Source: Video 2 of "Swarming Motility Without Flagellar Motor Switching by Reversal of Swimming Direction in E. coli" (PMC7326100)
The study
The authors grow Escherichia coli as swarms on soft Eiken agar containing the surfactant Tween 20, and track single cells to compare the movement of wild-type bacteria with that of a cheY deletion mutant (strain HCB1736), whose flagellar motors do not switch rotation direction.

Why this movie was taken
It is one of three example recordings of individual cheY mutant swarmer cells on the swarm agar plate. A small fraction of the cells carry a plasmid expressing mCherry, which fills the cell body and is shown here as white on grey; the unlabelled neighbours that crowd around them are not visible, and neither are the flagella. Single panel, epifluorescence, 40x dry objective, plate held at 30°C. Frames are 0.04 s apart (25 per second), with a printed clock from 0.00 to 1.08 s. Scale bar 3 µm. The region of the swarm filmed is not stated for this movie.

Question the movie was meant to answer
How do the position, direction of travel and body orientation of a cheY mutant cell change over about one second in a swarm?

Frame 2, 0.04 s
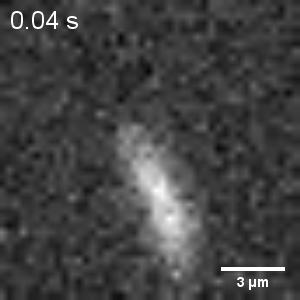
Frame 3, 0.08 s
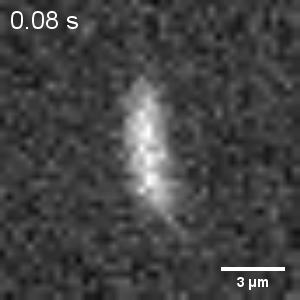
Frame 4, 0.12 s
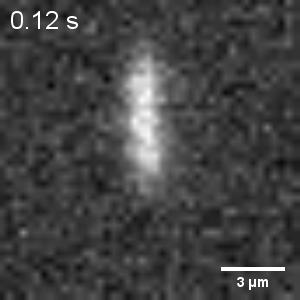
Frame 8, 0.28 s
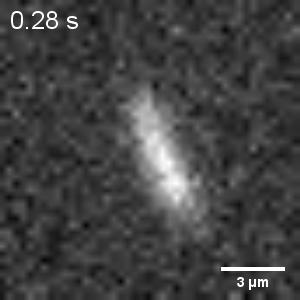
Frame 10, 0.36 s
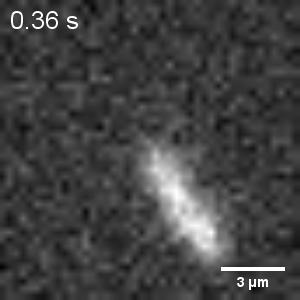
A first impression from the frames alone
A cell that should lack motor switching stalls, then backs up about a third of a body length or more, without turning round. Seen: the cell centre is nearly still in frames 4-6. The former rear pole then leads for about 4 µm along the body axis until frame 10, at up to about 40 µm/s, with no end-over-end turn. Known: without CheY the motors should stay counterclockwise, so this should not be a switch-driven reversal. Inference: either the filaments regrouped at the other pole while still turning counterclockwise, or neighbours and flow carried the cell back. The run is several times longer than the position error and lasts about four frames, so a brief recoil explains it poorly. The flagella are unlabelled, so the cause is open.

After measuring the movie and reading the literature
Non-switching swarm cell backs up without turning
One swarming bacterium whose motors should not change direction stops, slides back almost a full body length without turning round, then goes forward again. The paper already shows this same event, and what drove it in this cell cannot be seen.

In a crowded swarm, E. coli often get stuck and back out. Normally this involves motors switching direction. The cell here lacks CheY, so its motors should stay counterclockwise, and the first reader asked why it nevertheless backs up. The cause cannot be tested in this movie: flagella, neighbours and tracers are all invisible, and there is one event in one cell.

The event is real. The labelled cell arrives at 37-60 µm/s, almost stops for two frame steps, then slides tail-first for 4.6 µm by frame 10, peaking at 40 µm/s with sideways steps of 0.1 µm or less. That is about 0.85 of its half-maximum length, more than claimed. The axis turns only from 6.5° to 32°, so the cell did not swap ends. It halts for about one step, then moves forward again. Frames are unique and the centroid is insensitive to threshold. Of two other body-labelled swarm movies, S1 also shows backing without an end-over-end turn and S3 rotates.

It is already published. The text reports that cheY swarmers reverse about as often as wild type, mostly with the body axis unchanged, and that some show successive reversals. Figure 1B consists of stills from this very movie. The paper's explanation is that a jammed cell's filaments, still turning counterclockwise, roll to the other pole and re-bundle, as seen in Movie S5. The reader's first inference is the authors' own conclusion.

What I did not find discussed, in the passages read, is that this cell is fast. Reversals are said to take about 0.5 s, regrouping in S5 takes about 0.5-0.6 s, and the S1 cell dwells about 0.5 s. This cell makes two direction changes within 0.28 s, and frames 11-15 retrace the backward leg within 0.1 µm and about 2°. Other measurements go against reading this as pushing: the backing does not retrace the first arrival (0.8 µm off), the cell leaves the path at frame 16, and S1 also partly retraces. I therefore hold pushing by neighbours or flow at about 45% and regrouping at about 40%, close to undecided. Partial regrouping or opposed bundles could be fast enough.

The nearest other paper opened, PMC5703839, describes filament flipping without body turning, but with motor switching.

Verdict: observation confirmed and in the source paper; regrouping and pushing both remain open for this cell. The residue is a modest caution, from one cell, that body-only tracking cannot tell a pushed cell from a true reversal.

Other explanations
A. Authors' mechanism: counterclockwise filaments roll to the other pole and regroup (about 40%). For: seen directly in a labelled cheY cell (S5); almost purely axial motion, peak comparable to the swarm speed of 27 ± 7 µm/s. Against: would need two transfers in 0.28 s. Partial regrouping or opposed bundles would be faster, and in S5 much of the bundle had swung off the tail in about 0.15-0.2 s, so a fast case is not excluded. Untested in this cell.
B. Brief elastic recoil (about 8%). For: immediate turn-round. Against: 4.6 µm over four to five frames, and speed rises from 14 to 40 µm/s before falling.
C. Stage or focus shift, splice, tracking error (about 4%). Against: body angle changes with position, fitted length stays 6.6-7.1 µm, frames are unique. There is no fixed landmark before frame 19, so a stage shift is not excluded by a direct test.
D. Residual clockwise switching (about 3%). Established knowledge: a cheY deletion is essentially counterclockwise-only. Not testable here.

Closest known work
PMC7326100 (source, opened): same movie, same event, same named behaviour. Left as new: only the measured timing and retrace of this one cell.
PMC5703839 (opened at passages): reversals without body turning in agar and liquid crystal by filament flipping; differs in needing counterclockwise-to-clockwise motor switching.
PMC7522084 (abstract only): forward and backward swimming in E. coli ATCC10798; different strain, not a swarm.
PMC8291660 (abstract only): tumbling mechanics, needs motor reversal.
Turner 2010, wild-type swarm reversals: not opened (the id tried, a check, was not in the open collection); known here only through the source.

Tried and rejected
Tested and not supported: duplicated frames, threshold-dependent centroid, a hidden end-over-end turn. Looked for dim neighbours as flow markers in frames 1-18: none above noise.
Results against the pushing reading: no retrace of the first arrival; departure from the path at frame 16; partial retrace in S1 as well. S3, the rotating control, does not retrace, so the measure can fail.
Not done: flagellar timing in S4 and S7, wild-type controls (no wild-type movie supplied). Ten word-matched searches are a limited literature test.

